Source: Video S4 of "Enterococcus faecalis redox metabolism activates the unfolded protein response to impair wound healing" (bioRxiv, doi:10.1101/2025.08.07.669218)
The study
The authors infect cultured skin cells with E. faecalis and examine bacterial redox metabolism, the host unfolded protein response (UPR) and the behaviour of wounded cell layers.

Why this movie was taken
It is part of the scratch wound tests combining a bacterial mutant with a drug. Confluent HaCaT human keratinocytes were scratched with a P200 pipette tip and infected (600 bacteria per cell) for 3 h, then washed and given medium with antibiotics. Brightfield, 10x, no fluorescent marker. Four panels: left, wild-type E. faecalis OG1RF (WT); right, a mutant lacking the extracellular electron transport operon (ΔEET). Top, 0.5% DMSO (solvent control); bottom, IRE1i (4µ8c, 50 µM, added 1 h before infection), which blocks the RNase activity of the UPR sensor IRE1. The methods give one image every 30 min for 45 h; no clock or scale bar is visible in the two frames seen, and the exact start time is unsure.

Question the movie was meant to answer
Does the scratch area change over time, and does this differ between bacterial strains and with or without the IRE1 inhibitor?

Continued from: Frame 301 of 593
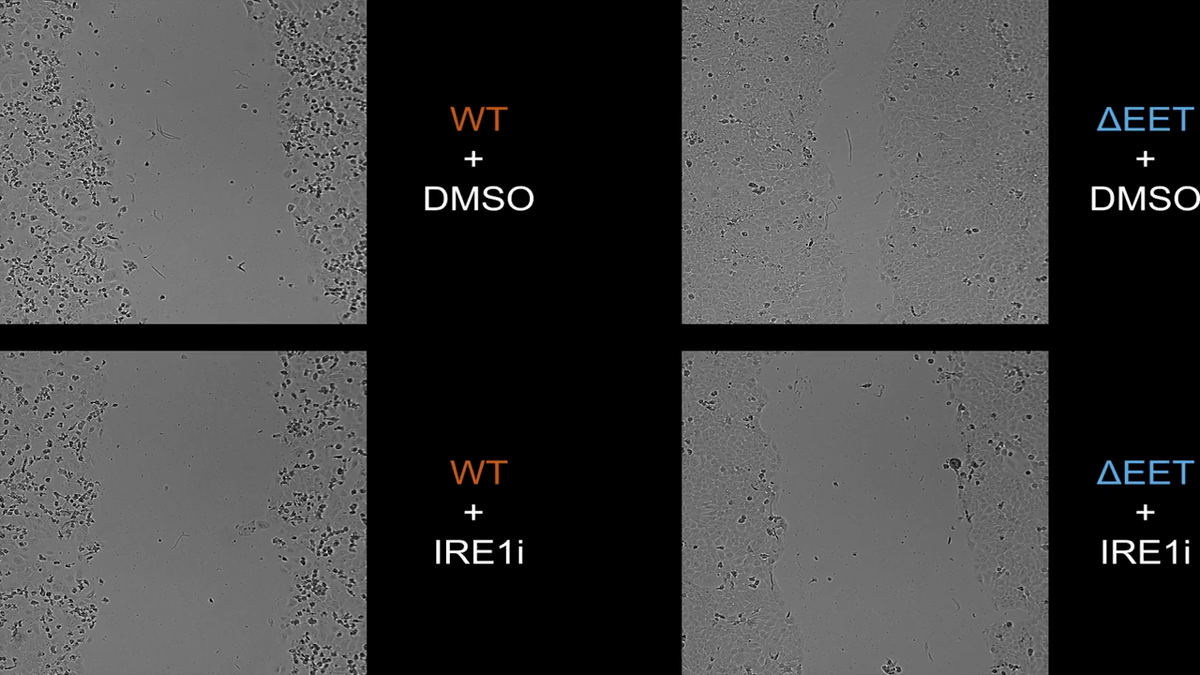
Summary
HaCaT keratinocytes close a scratch when living, attached cells crawl inward as a joined sheet. Wild-type infection disrupted this early. In WT + DMSO, cells shrank into strands by frames 13–19 (about 1–1.5 h by the stated interval), then into compact bodies by frames 61–99 (about 5–8 h), while both margins retracted and the gap widened by about 15%. From about 15 h (frame 181) surviving flat cells slowly brought it back to roughly its starting width. WT + IRE1i accumulated shrunken cells slightly later, but its margins neither retracted nor advanced.

ΔEET-infected sheets stayed largely intact. In ΔEET + DMSO, advance appeared by about 11.5 h (frame 139) and was clearly collective by 15 h (frame 181). By 24 h (frame 301) the gap had lost about 70% of its width. ΔEET + IRE1i kept coherent sheets but advanced slowly from both sides.

EET therefore probably drives much of the injury. This movie shows neither oxidants nor UPR activity, but in a companion movie catalase lets a wild-type-infected wound narrow, which supports hydrogen peroxide as a cause. IRE1 inhibition did not restore closure of wild-type wounds. The last picture (24 h) is simply held to the end of the file.

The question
Largely answered, for one field per condition. Over 24 h the scratch narrows by about 70% in ΔEET + DMSO and 15–20% in ΔEET + IRE1i. It shows no net change in either wild-type panel, although WT + DMSO first widens and then narrows again. Frames 1, 61, 139, 217 and 301 show this; frame 19 shows the early wild-type damage.

The strain difference with DMSO is clear. With inhibitor, closure is slower for ΔEET and absent for WT. This movie has no uninfected panel, but in a companion movie uninfected gaps narrow by about 54% with DMSO and 37% with IRE1i. ΔEET + DMSO thus closes at least as well as uninfected cells, and 4µ8c slows cells even without infection. Single fields and unequal starting gaps prevent firm conclusions about effect size or IRE1 specificity.

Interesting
1. WT + DMSO retracts and then partly recovers, while WT + IRE1i holds its margins despite many shrunken cells (frames 19–301). IRE1 output may promote contraction or loss of adhesion, or the two wells may differ by chance. The different courses are fairly certain; the cause is not. Replicate wells, traction imaging and myosin light-chain staining with and without IRE1 would test this.

2. ΔEET + IRE1i sheets look packed and attached, yet advance slowly (frame 301). IRE1 RNase output may support migration even when cells survive, or 4µ8c may act off target. Slowing is fairly certain, mechanism uncertain. Test RNase-dead IRE1, a second inhibitor, and rescue with spliced XBP1.

3. Dark bodies shift with the sheets while debris on bare substrate stays fixed, and flat cells show between and beneath them late in the wild-type wells (frames 217–301). They may be dead cells carried on survivors, or contracted living cells. Movement is fairly certain, identity low. Propidium iodide, annexin V and nuclear tracking would separate these, and EdU would show whether division replenishes the sheet.

